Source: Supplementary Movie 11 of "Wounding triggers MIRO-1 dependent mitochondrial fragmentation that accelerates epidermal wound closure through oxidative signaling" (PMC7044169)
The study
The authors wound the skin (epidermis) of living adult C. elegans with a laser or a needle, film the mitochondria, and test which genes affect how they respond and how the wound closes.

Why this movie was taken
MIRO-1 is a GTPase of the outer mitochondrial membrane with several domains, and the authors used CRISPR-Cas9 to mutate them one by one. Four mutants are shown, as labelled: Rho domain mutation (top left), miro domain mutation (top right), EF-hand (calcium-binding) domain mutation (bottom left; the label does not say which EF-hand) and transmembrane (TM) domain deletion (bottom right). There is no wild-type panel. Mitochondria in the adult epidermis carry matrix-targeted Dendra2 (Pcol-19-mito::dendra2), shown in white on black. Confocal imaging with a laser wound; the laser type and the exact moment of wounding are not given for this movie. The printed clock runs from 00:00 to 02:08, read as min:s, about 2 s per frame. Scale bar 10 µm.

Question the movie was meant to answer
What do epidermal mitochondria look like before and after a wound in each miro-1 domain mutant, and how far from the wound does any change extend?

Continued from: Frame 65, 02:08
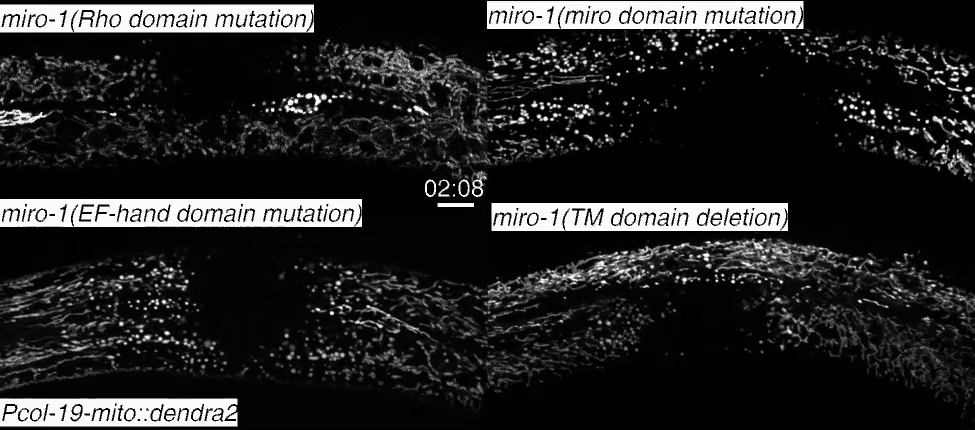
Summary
The adult epidermis is largely one shared-cytoplasm sheet, so local damage can reach mitochondria far from it. From 00:00 to 00:08 all four networks were stable, with different baselines: a mesh in the Rho mutant, threads and short, thick mitochondria in the miro-domain mutant, long tubules in the EF-hand mutant and dense tubules in the TM deletion. At 00:10 each epidermis lost Dendra2 across a patch, mitochondria beside it beaded in place within about 2 s, and the miro-domain wound recoiled by about 7 µm. The Rho mesh settled by about 00:30. EF-hand rounding crept outward until about 01:48, some miro-domain rods rounded further, and TM-deletion dots filled in slowly on one flank. Meanwhile bright branched EF-hand tubules that had beaded by 00:22 were nearly continuous again by about 00:42. The EF-hand animal's flexing, up to 8 µm, carried mitochondria passively. Through 02:08 dots nearest the wounds stayed round and no gap refilled. Calcium, osmotic stress and direct laser injury remain possible triggers; matrix label cannot prove outer-membrane division.

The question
The movie answers this partly. Before wounding (00:00) networks are as described above; afterwards (00:16, 02:08) every mutant has a gap bordered by rounded mitochondria. By 02:08 dots reach roughly 10 µm beyond the gap in the Rho mesh, but about 35 µm along its midline strand on one side; roughly 20-30 µm in the miro-domain mutant; 20-30 µm, mixed with tubules, in the EF-hand mutant; and about 10 µm on one side and 15-20 µm on the other in the TM deletion. These are approximate, because gap edges are ragged. No lesion abolishes rounding. In the wild-type animal of Supplementary Movie 12, rounded mitochondria reach nearly to the ends of the field and keep rounding over 2 min, so slow progression is not peculiar to these mutants. With one animal each, unequal wounds and no matched wild-type panel, neither reduced spread nor a domain's role can be judged from this movie.

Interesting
First, the response may respect tissue compartments or strands. TM-deletion tubules on one flank persist close to the gap, and the Rho midline strand beads to about 35 µm on one side, while a bright thread only about 12 µm from the opposite gap edge stays filamentous. Cell borders could limit the signal, but so could wound placement or depth. Moderate confidence in the pattern; test with a junction marker, a calcium reporter and wounds at varied positions.

Second, EF-hand rounding has a slow later phase: on one flank tubules 8-16 µm from the gap round up by about 01:00, and dots at 24-32 µm appear between about 00:54 and 01:48. A lasting signal (wound-induced calcium is reported to persist for at least an hour [PMC7855202]), delayed swelling, fission or repeated bending could drive it. Moderate confidence, because it holds when the tissue is followed through its movement, though focus may contribute; test with z-stacks in immobilised animals, and by wounding fission-defective animals.

Third, some beading reverses. EF-hand branched tubules 10-20 µm from the gap beaded within seconds and looked nearly continuous about 30 s later, beside dots that stayed round, as expected if they pearled without dividing; reversible pearling follows calcium loading in other cells [PMC13627768]. Moderate confidence in the pattern, because focus could hide and then reveal thin links, and low in its cause; test with matrix calcium and membrane-potential reporters, and by photoconverting Dendra2 in single beads to check whether their matrices remain connected.

